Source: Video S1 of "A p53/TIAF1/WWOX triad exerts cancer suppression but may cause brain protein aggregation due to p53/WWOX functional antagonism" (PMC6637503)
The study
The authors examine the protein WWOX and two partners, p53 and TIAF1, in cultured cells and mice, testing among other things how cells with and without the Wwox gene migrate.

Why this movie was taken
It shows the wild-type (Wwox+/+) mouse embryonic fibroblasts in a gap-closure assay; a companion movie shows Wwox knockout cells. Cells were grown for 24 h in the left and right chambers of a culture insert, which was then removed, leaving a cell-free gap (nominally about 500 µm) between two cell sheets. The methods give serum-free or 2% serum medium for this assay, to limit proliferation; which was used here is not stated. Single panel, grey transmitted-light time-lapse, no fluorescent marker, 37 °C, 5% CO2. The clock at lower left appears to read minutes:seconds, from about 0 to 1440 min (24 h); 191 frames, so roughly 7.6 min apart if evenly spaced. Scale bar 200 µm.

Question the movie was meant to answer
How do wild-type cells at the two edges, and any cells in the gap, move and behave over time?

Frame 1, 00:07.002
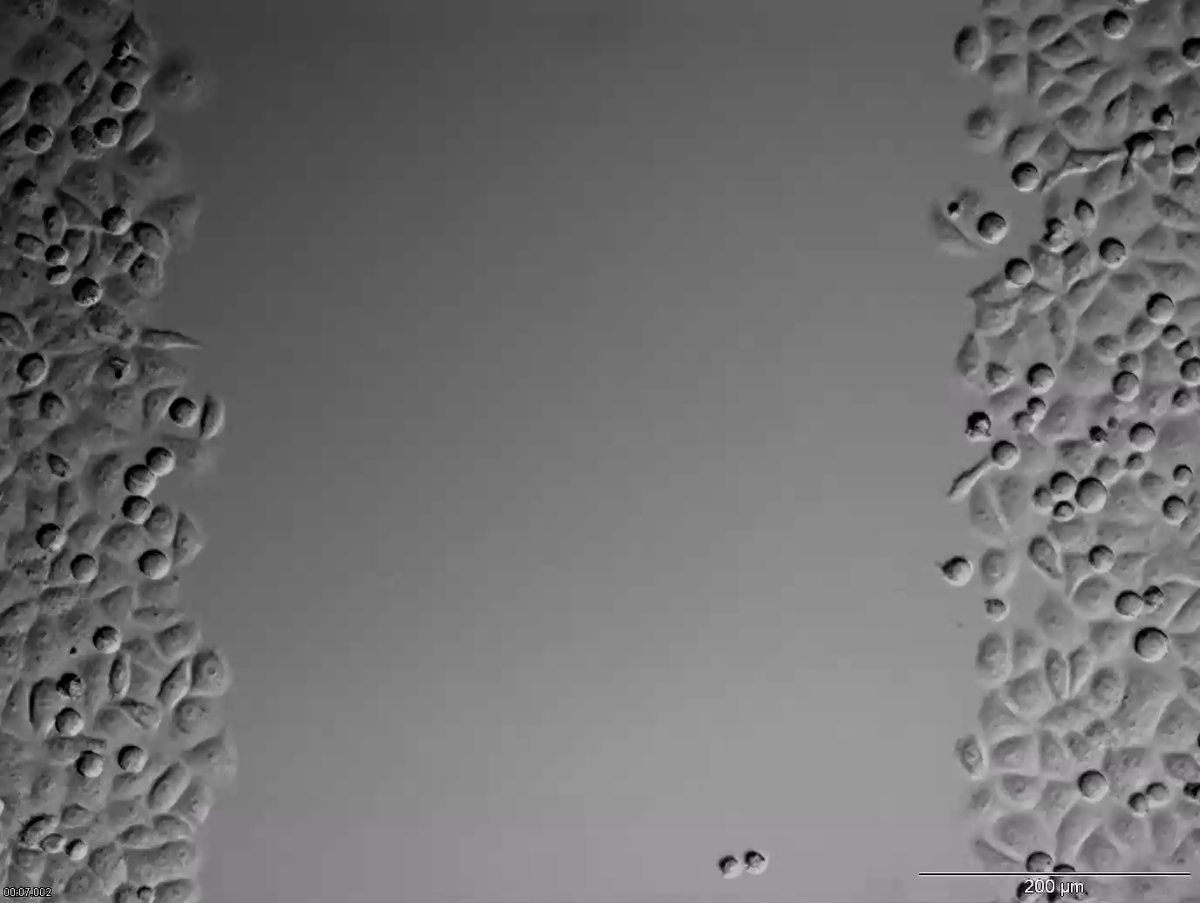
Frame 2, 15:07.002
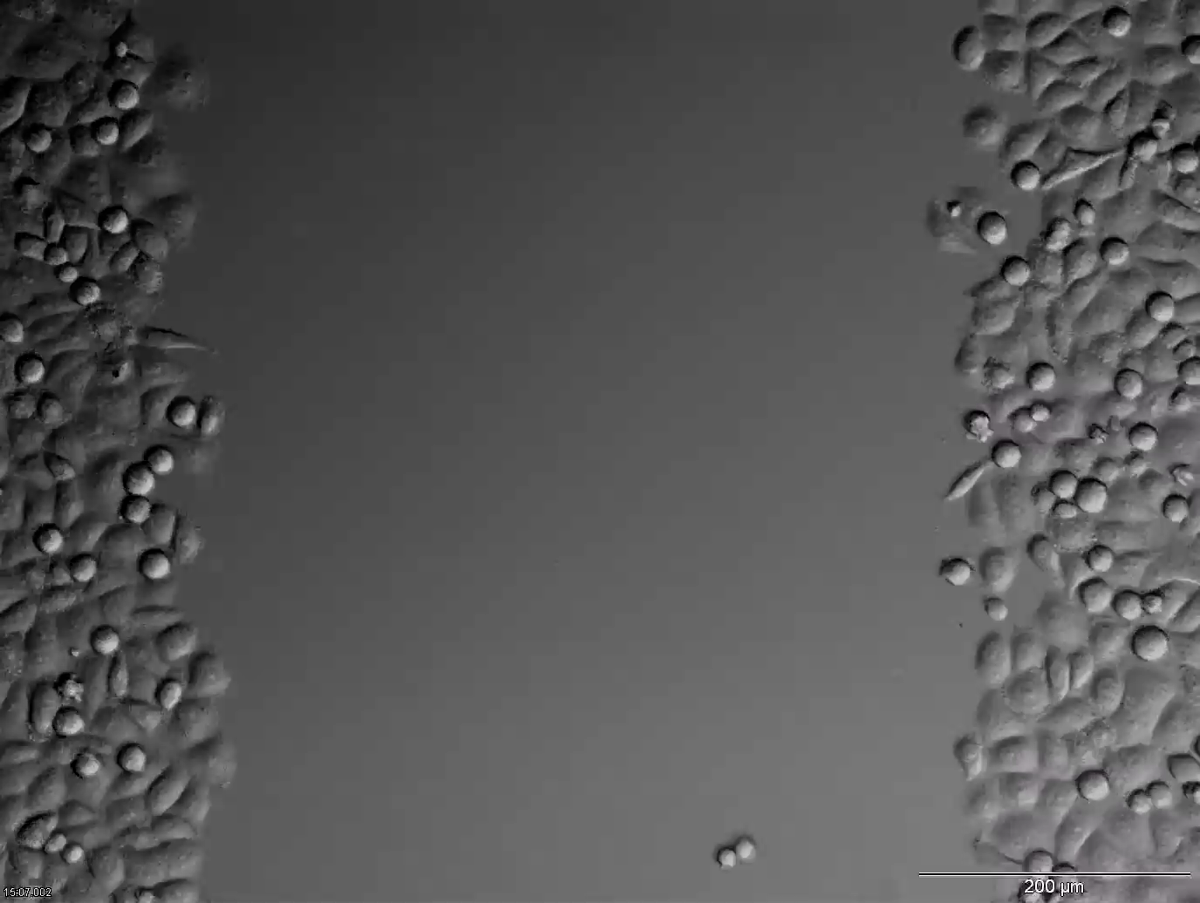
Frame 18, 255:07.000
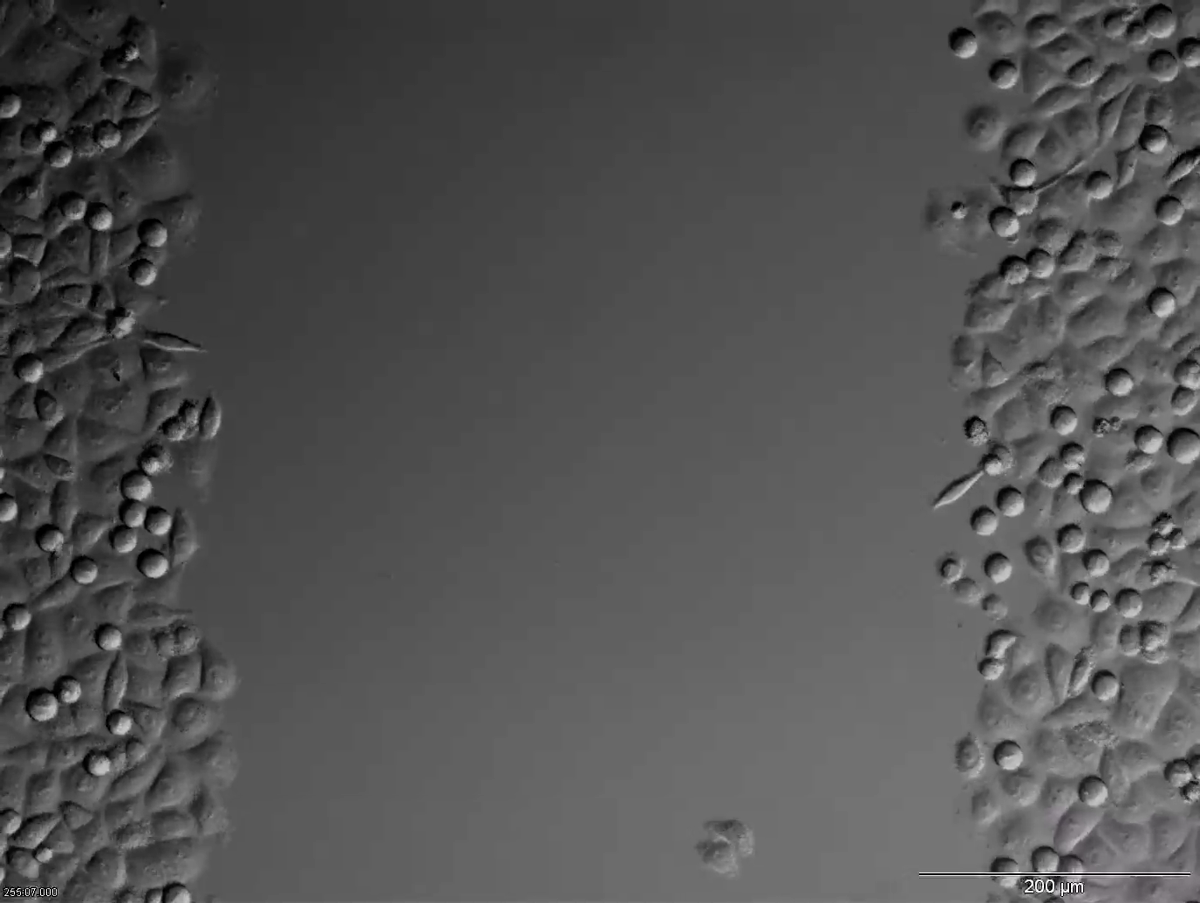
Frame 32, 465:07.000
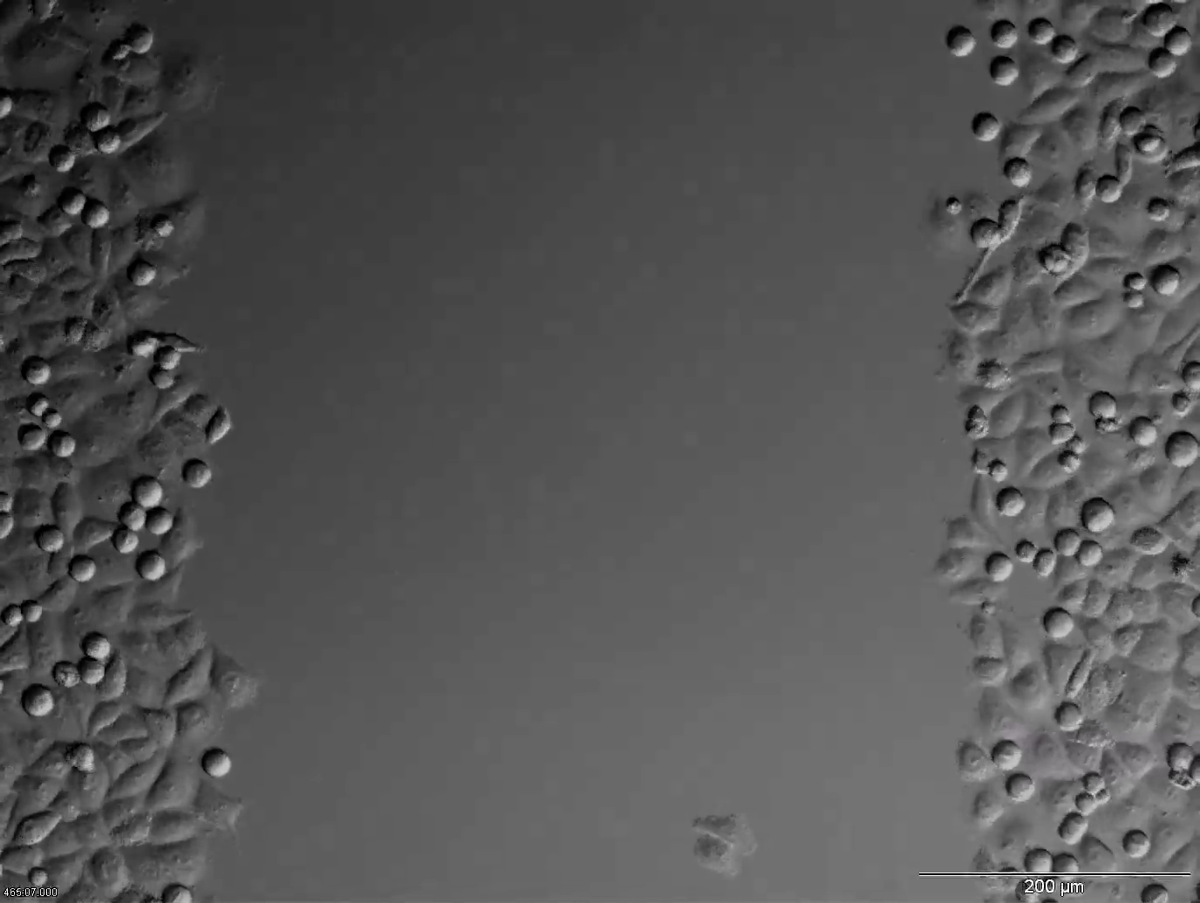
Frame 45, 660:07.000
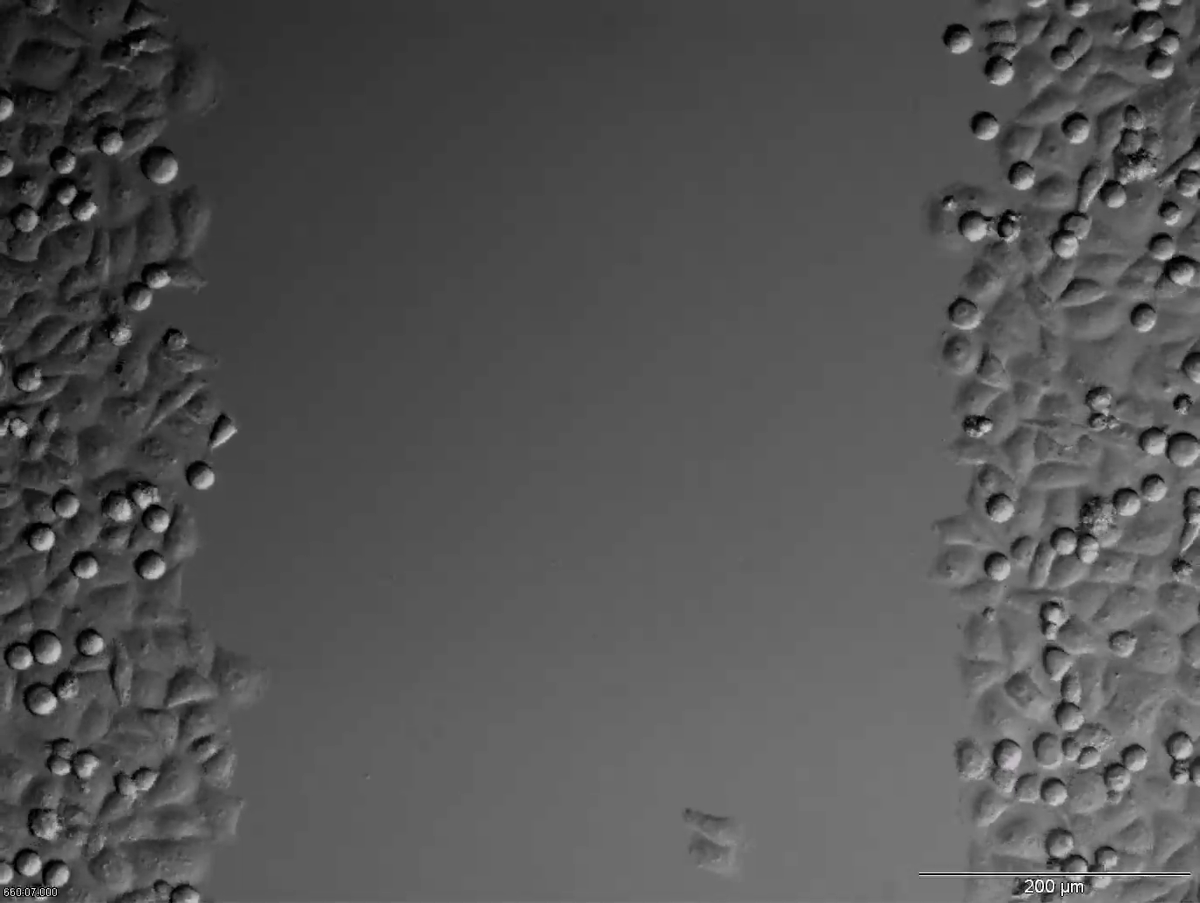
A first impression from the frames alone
Free cells attach, divide and spread but do not migrate, so neighbour restraint cannot be the whole explanation. Seen: two touching round cells flatten by frame 18 and stay put for about 28 h. They round up and divide between about frames 131 and 151, and the four progeny form a small ring that hardly travels by frame 191. Known: isolated fibroblasts on an adhesive substrate usually crawl. Inference: proliferation is active while migratory drive, polarity or substrate traction is weak. Low serum alone fits poorly because the same cells divide.

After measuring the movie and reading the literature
A stray cell pair divides but stays put
One pair of wild-type mouse cells stranded in an empty gap settled, divided into four and spread without leaving the spot, but the cells stayed joined to each other for almost the whole two days, so the movie does not show how a lone cell would behave.

The deciding comparison, a truly single wild-type cell against a pair, cannot be made: this movie contains no isolated spread cell and the knockout movie has no free spread cells at all. What follows concerns one clone.

The events are real. Two round cells in the gap shift by under 20 µm in the first half hour and flatten within about 4 h. The clock restarts at frame 95 and runs at 15 min per frame, so the record is 47.5 h long. Over the 27 h from frame 18 to 127 the centre of the pair moves 7.4 µm net. Both cells then divide, at about 33.75 and 35.5 h, and four daughters respread in a ring. By the end the clone has doubled its area, with its centre 11 µm from its frame 18 position. Drift and repeated frames do not explain this.

The inference is weaker. The cells are free of the sheets but not of each other: they form one connected object in 182 of 191 frames, parting mainly while round in mitosis. Partner adhesion was therefore never removed, and only restraint by the large sheet is ruled out. They may be sisters, by size and by near-synchronous next mitoses, but their slow, staggered first spreading fits a dislodged doublet as well.

Nor is the clone clearly exceptional. Texture in the sheets moves about as little over 1-4 h, at coarse resolution, and the edges advance only 0.8 µm/h. The match is imperfect: the clone's borders move outward about 18 µm on average, roughly half the edge advance. The paper describes the line as tightly joined and slow. Against a purely adhesive account, it also says TGF-β makes more wild-type cells migrate individually, which favours weak drive. I hold a mixture of cohesion and low drive at about 55%; the shares are untested.

On serum, the Methods allow none or 2%, and a later paper says 2% supports migration but not division. Two of two cells dividing near 34 h sits awkwardly with that, but the medium used is unknown.

The paper reports slow wild-type migration (Figs 2, S1, S3), not this clone. The nearest published case is sister doublets of MDA-MB-231 that stay together and rotate vigorously. What is left is one quiet clone, an ordinary event, scored low.

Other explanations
1. Weak intrinsic drive or polarity alone, independent of contact (the first reader's reading): about 25%. For: slow edges beside free space; TGF-β is reported to release individual migration. Against: no isolated cell tests it; protrusion and shape change do occur.

2. Medium as sole cause (too little motogen): about 12%, more as a contributor. For: Methods give serum-free or 2% FBS, unspecified per movie. Against: a later paper says 2% FBS supports migration but not division, yet 2 of 2 cells divided at about 34 h. Division does not strictly exclude low serum (inference). Medium is unknown, so this cannot be settled.

3. Gap substrate wrong for traction: about 5%. The founders spread to about 1000 µm² each and 4 of 4 daughters respread, so adhesion is adequate; traction unmeasured.

4. Artefact (frozen frames, drift correction): <1%. Checks. Compression makes some adjacent frames nearly identical but cannot hide net motion over hours.

Remainder: unlisted causes, for example damage to a dislodged pair.

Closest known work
Nearest: PMC8491951 (opened). Sparse MDA-MB-231 cells form doublets because daughters stay together after division (cycle ~32 h); doublets and quadruplets rotate strongly. Same: doublet-to-quadruplet clone, similar cycle length. Left as new: one wild-type MEF clone that barely turns or travels; a single descriptive case.
PMC6637503 (source, opened): slow, tightly joined WT MEFs; no free clone described.
PMC6529460 (opened): WT MEFs collective, Wwox-/- individual; knockout daughters facing wild-type cells part after division, one forward, one back. Here WT daughters stay together, but no other genotype faces them.
PMC8211909 (opened): 2% FBS supports migration but not division; bears on the serum argument.
PMC5705666 (abstract only): motility and proliferation uncoupled by CD44 deletion, different manipulation.

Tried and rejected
First clone segmentation caught the compression band at the bottom edge; replaced, with 8 frames still failing. Size measurement over-splits flat cells, so only round-body values are used. Sheet phase correlation drifts 10-12 µm inward on both sides in opposite directions: advance, not stage drift. Knockout 1 h displacement (medians 3.3 µm) rests on 246-296 of 1188 patches per side and is not used. Round bodies late at the edges rejected as free migrating cells: they stay round or appear suddenly. Claim that the clone expands like the sheet edges: weakened, since it expands about half as far. Literature searches gave no closer stationary fibroblast clone.

